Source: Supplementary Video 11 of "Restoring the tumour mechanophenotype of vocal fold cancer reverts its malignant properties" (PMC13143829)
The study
The authors use patient-derived vocal fold cancer cell lines from an early (mobile, T1) and an advanced (immobile, T3) tumour, and ask how matrix composition, substrate stiffness, adhesion and mechanical stimulation affect their behaviour.

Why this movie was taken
It belongs to a proliferation series in which T1 or T3 cells are grown on soft (0.5 kPa) or stiffer (50 kPa) hydrogels or on plastic, coated with collagen I and fibronectin or with Matrigel (mainly laminin and collagen IV). This one shows T1 cells (UT-SCC-11, human glottic larynx) on Matrigel-coated plastic, seeded as single cells at about 5,000 per cm2. No drug is listed; medium was changed every second day. It is a single label-free, greyscale transmitted-light view with no fluorescent marker. Incucyte ZOOM, ×10; caption: every 2 h for 116 h (Methods says 96 h). No clock or scale bar is visible; the file repeats frames, and cells are already in groups in the first usable frame, so its exact time is unsure.

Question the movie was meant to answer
How do T1 cells proliferate and cover the surface on Matrigel-coated plastic over several days?

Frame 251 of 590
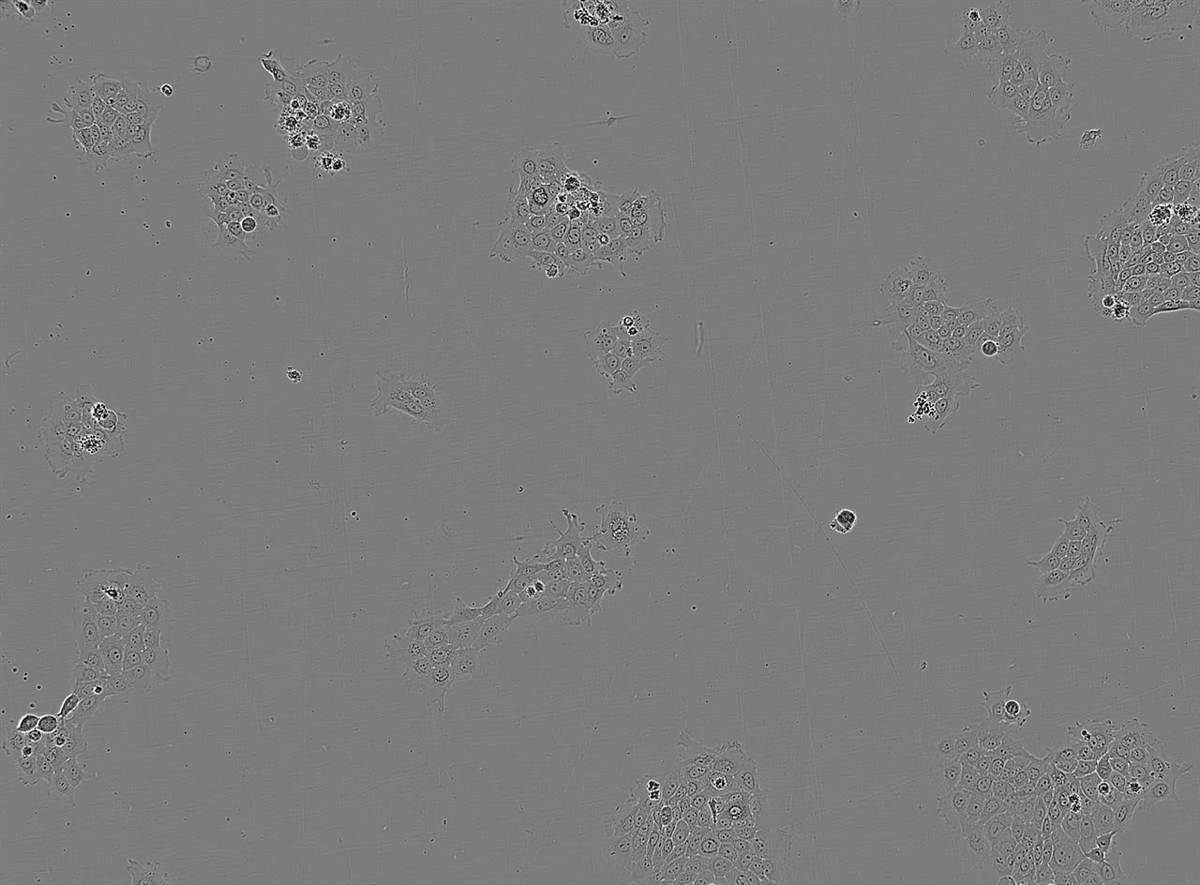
These are squamous carcinoma cells from an early glottic tumour, still behaving as an epithelium: neighbours hold together, probably through cadherin junctions, and grip the Matrigel coat, most likely through integrins that bind laminin and collagen IV. Rigid plastic beneath lets such adhesions bear load, so cells can flatten and pull. Coverage can rise through division, spreading, migration or merging of colonies, and falls with death or detachment; the movie tests how these add up over days.

At this point, about 50 h into imaging, the population is a set of separate cohesive islands, from a few cells to many dozens, with most of the matrix still bare. The cells began as scattered singles and a few loose groups, and covered area stayed near a fifth of the field or less until about 46 h. The islands therefore probably grew by gathering as well as dividing, with losses offsetting much of the early gain. Polygonal cells with clear nuclei and nucleoli pack tightly inside the larger islands, while many rim cells spread wider and extend ruffled or spiky protrusions onto free matrix. One elongated colony, a single broad island a few hours earlier, is now drawn into a narrow strand between two parts, so its halves are probably pulling apart.

Smooth, round cells on some islands may be in mitosis, but one frame cannot separate that from loosening. Clumped, blebbed bodies, and a lone one on open matrix, look more like dying cells, so growth probably already runs alongside some loss.

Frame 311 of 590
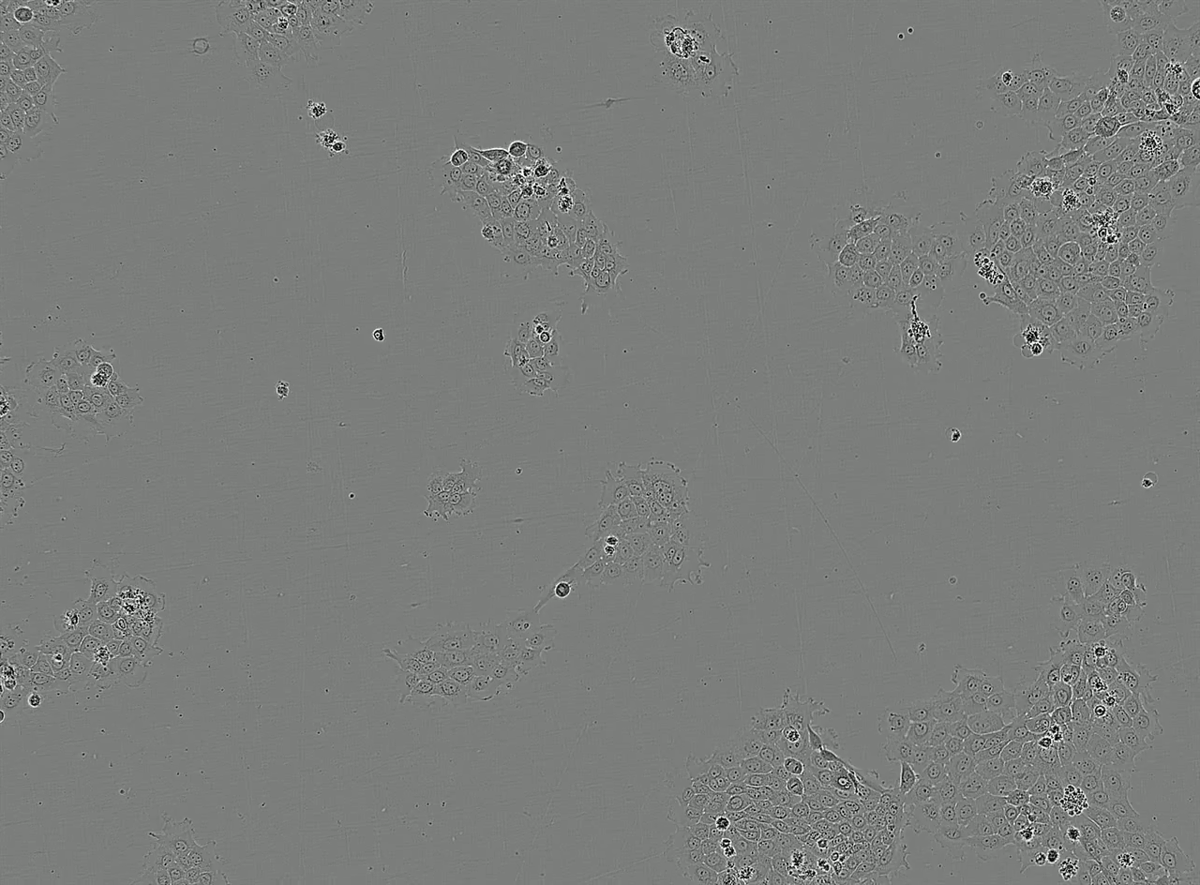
The islands are now moving as cohesive units and fusing, so coverage is being redistributed as well as added. Near the right edge, one colony advanced inward and joined the island above it into a broad sheet that almost touches its smaller neighbour. Below, two large colonies have met, and a third has joined one of them. This probably reflects rim cells pulling on the laminin-rich coat while junctions transmit that force to followers. At the upper left, two islands merged and then moved off together past the field edge, leaving dead clumps behind on the matrix.

Cohesion has limits: the linking strand noted earlier has thinned to a near-broken thread carrying a round cell, as its two halves pull apart. Division probably contributes: two small dark cells sat side by side on another upper-left island and were flat again by the next image, as re-spreading daughters would be. Blebbed bodies persist on and beside the sheets, so growth still coexists with death. Cells also cross the field edges in both directions, so local coverage is not a clean measure of proliferation.

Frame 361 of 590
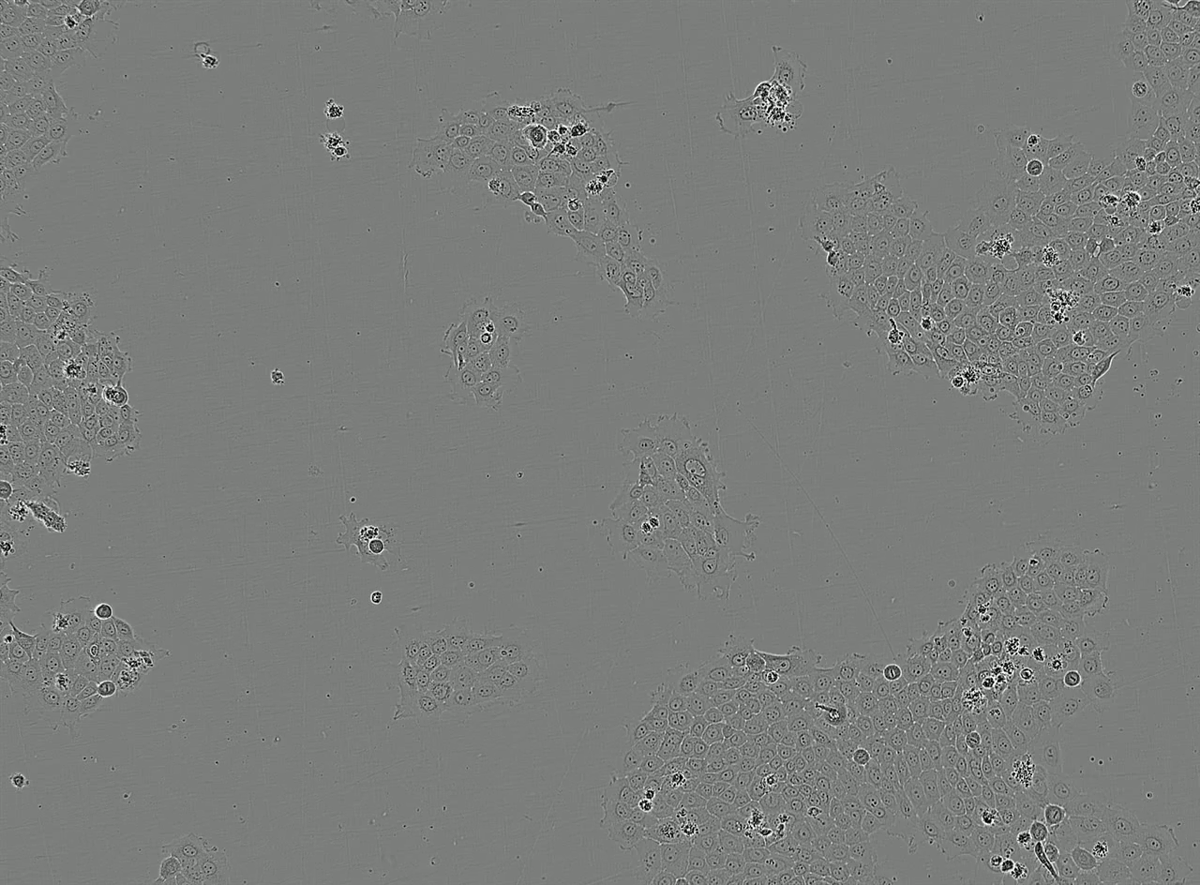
The large colonies are consolidating into continuous epithelial sheets while two small groups shrink. In the right-hand sheet, the smaller neighbour closed its last gap and the seam disappeared among packed polygonal cells, suggesting new junctions formed between former rim cells. The lower colonies likewise lost their cleft. A sheet also expanded at the left edge, apparently joined by the nearby island, so immigration still contributes.

The linking strand snapped early; its two islands then became compact, as if released from tension.

Division is now better supported: several smooth round cells in or beside the right-hand sheet contain a dark central bar resembling a metaphase plate, and one later gives way to flatter cells.

Loss is most visible in small groups: the little central-left island and the topmost one have shrunk to a few spread cells carrying blebbed bodies, probably through apoptosis. Both still hold spread, nucleated cells, so neither is lost. Fewer neighbours might reduce survival signals, but other small islands persist, so size alone cannot explain this.

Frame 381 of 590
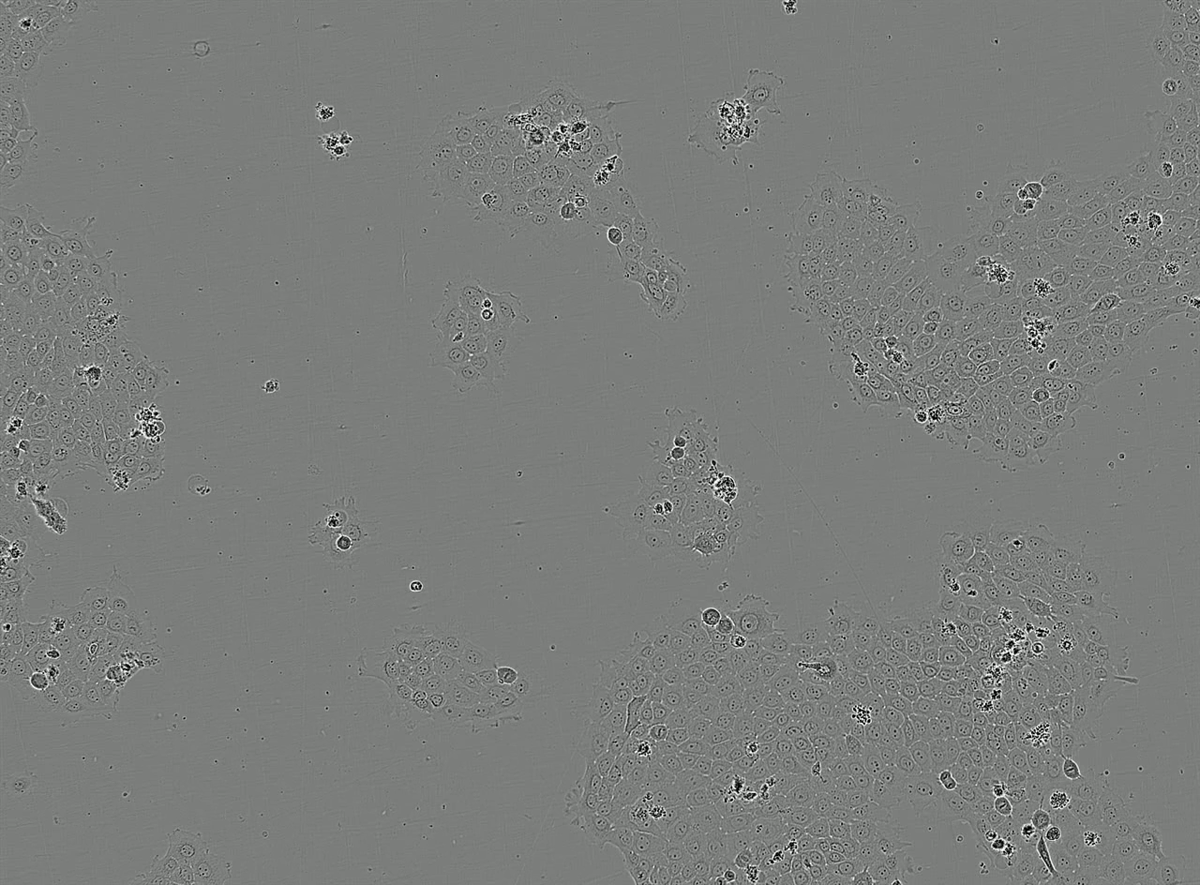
The two large sheets are still advancing while division and death go on inside them. The right-hand sheet has pushed its lower margin toward the lower sheet, whose upper lobe has advanced to meet it, so the bare matrix between them is nearly halved. Both rims stay ruffled, which fits crawling margin cells drawing cohesive followers forward.

Division is now traceable. A round cell with a plate-like bar at the lower sheet's margin is replaced by two small adjacent cells, which later can no longer be told apart from their flat neighbours, so the daughters probably re-spread into the epithelium. A second round cell deeper in the sheet leads less clearly to a similar pair, then a blebbed body appears nearby, possibly a failed mitosis.

The central island has contracted. Its very large rim cell collapsed abruptly into a blebbed mass, probably by apoptosis, and the broad protrusions beside it withdrew. Losing one such spread cell costs much anchorage and coverage.

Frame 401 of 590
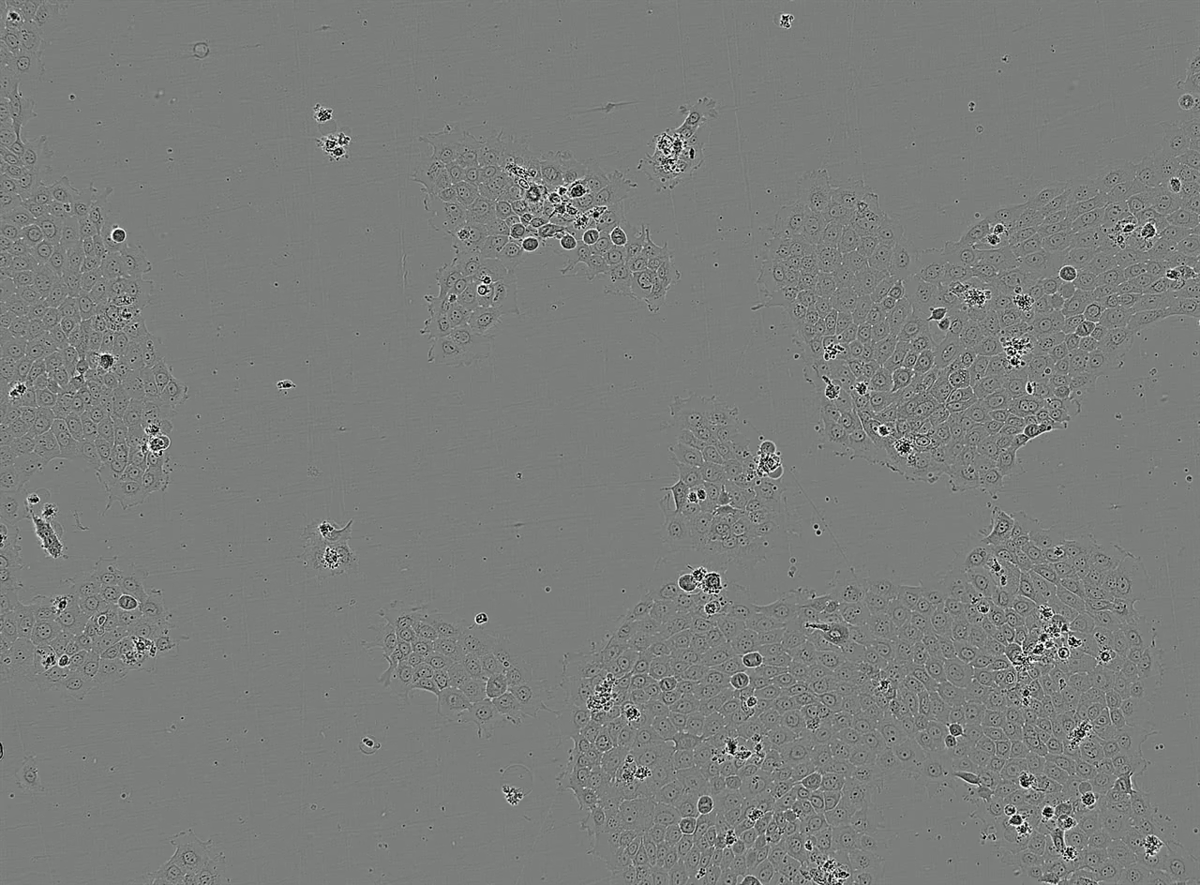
The islands keep fusing through crawling, while the two large sheets have nearly met without joining. The small island below the upper-central colony has spread and merged with it, after that colony's body drew in and then re-flattened. So the islands' edges pulse rather than only advance.

The gap between the right-hand and lower sheets closes steadily to a thin strip. Beside it, one corner of the right-hand sheet's margin has pulled back into a smooth, concave edge with thick, elongated cells, probably an actomyosin-tensed rim that has lost protrusions; in other epithelia, concave edges favour contractile cables over crawling (PMC12527913). The central island, which had contracted, has spread again and almost touches the lower sheet.

Division continues inside the lower sheet: one round cell shows two parallel dark bars, consistent with separating chromosomes in anaphase, next to another with a single plate. The upper-central colony also carries a row of about five round cells, at least two with a plate. Packed interior cells are thus still cycling, with no sign yet that crowding has stopped them. Blebbed bodies persist among them.

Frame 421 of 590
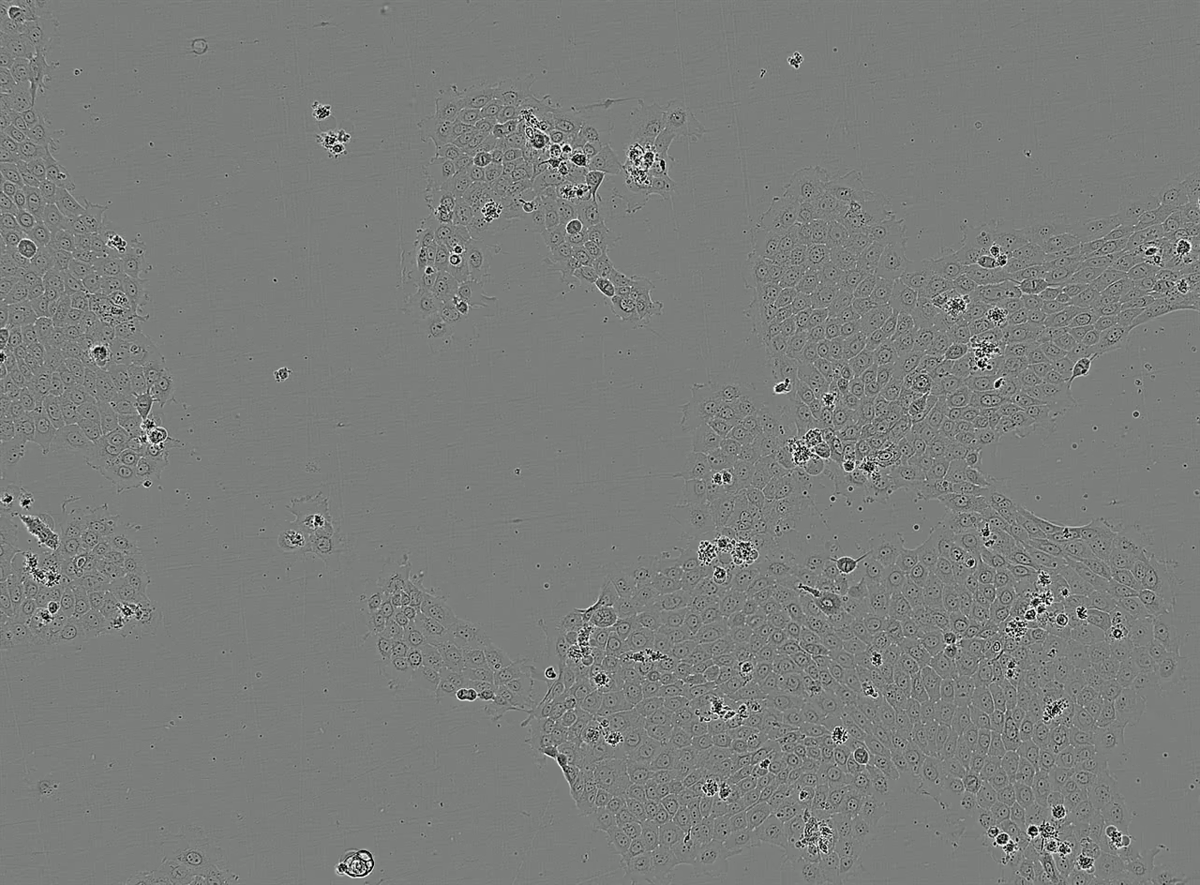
The two large sheets and the central island have joined into one epithelium, turning the open channel between them into a shrinking pocket of bare matrix. The sheets made contact first, at the lower sheet's upper corner. The central island then bridged to both, and cells now advance into the pocket from several sides. On its outer side, the junction is bordered by a smooth, concave rim of stretched cells, probably carrying actomyosin tension across the new bridge. To the left, the neighbouring small island has reached the lower sheet too, so coverage is growing partly by colonies merging.

Division feeds this growth. A round cell on that small island is replaced by two adjacent rounded cells, and a round cell with a plate-like bar sits near the pocket, still tethered by thin processes. Blebbed bodies persist, some beside the fusion site.

The topmost and central-left groups both still hold spread, nucleated cells, and the topmost has moved close to the upper-central colony.

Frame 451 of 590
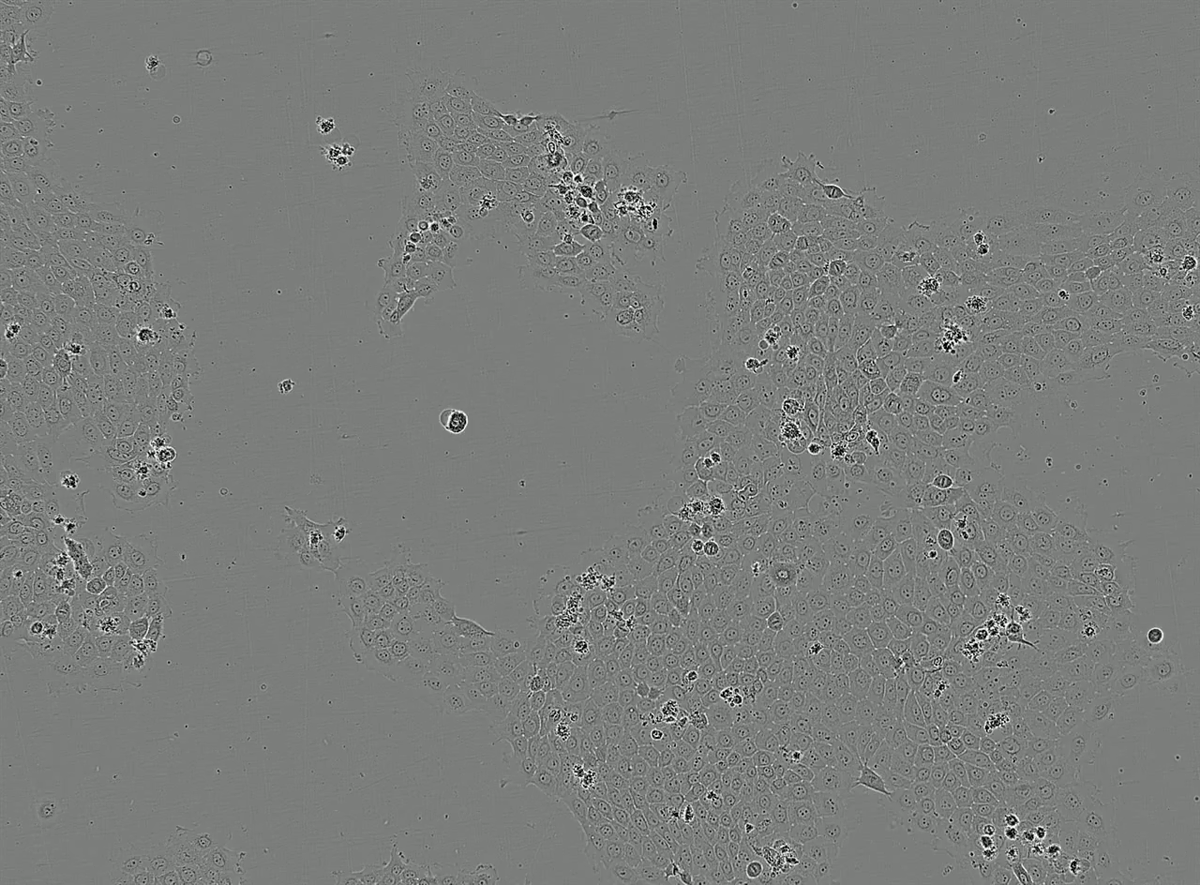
The epithelium has sealed its enclosed pocket of bare matrix and reinforced the new junction. Closure was mostly early: border cells spread thin, ragged lamellae across the gap, and by the end broad, flat cells with widely spaced nuclei form a continuous layer there. That favours crawling over a contractile purse-string, though a weak actin cable would be invisible here. On the outer side, the taut, concave rim has given way to ruffled lamellae that advance into the notch, so tension there has probably eased and protrusion resumed.

Near the sealed region, two smooth, round cells, at least one with a plate-like bar, suggest that joining does not halt cycling. New neighbours can thus still be added after free edge is lost.

The topmost group has now fused with the upper-central colony, carrying its blebbed bodies along. The small island's link to the lower sheet has broadened, and the central-left group contracted, then re-spread beside that island, so its cells remain viable. Cells also appear along the bottom edge, so immigration still adds to coverage.

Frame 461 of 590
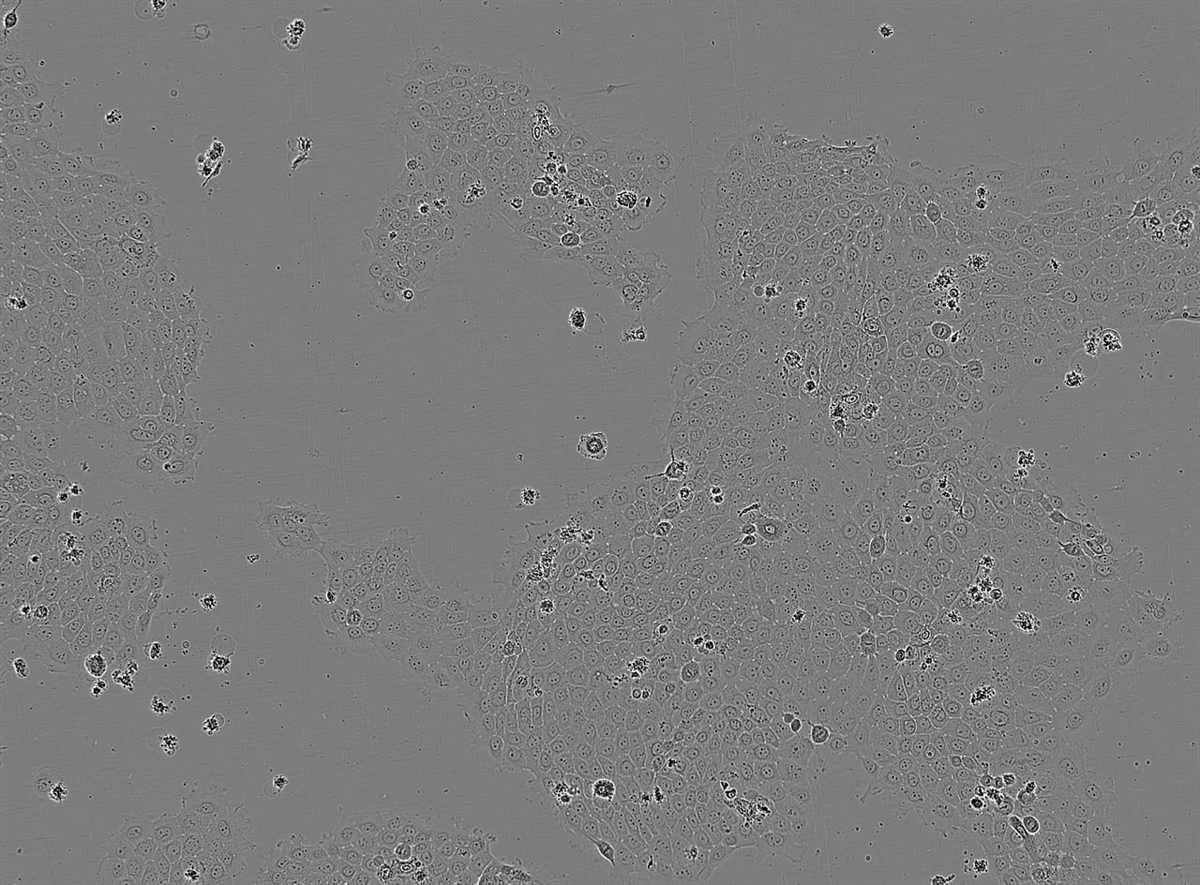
The epithelium has come through an abrupt redistribution of its dead cells with its sheets intact. Many blebbed bodies now lie on bare matrix, especially beside the left sheet, while several clumps on the living colonies have thinned or gone. Because the whole view also jumped, this was probably plate handling for a medium change that swept loosely held corpses around, rather than a burst of death. Their position no longer shows where cells died, and clearance from a colony is not recovery. The jump also exposes more of the bottom-edge islands, so their growth is partly apparent.

The living cells stay anchored and joined: the former pocket remains a continuous layer of flat cells. The central-left group, now several spread cells, has reached the neighbouring small island, and the upper-central colony's lower lobe has re-flattened. Cycling continues: plate-bearing round cells persist within the right-hand sheet, and a pair of small rounded cells near the sealed region is probably newly divided.

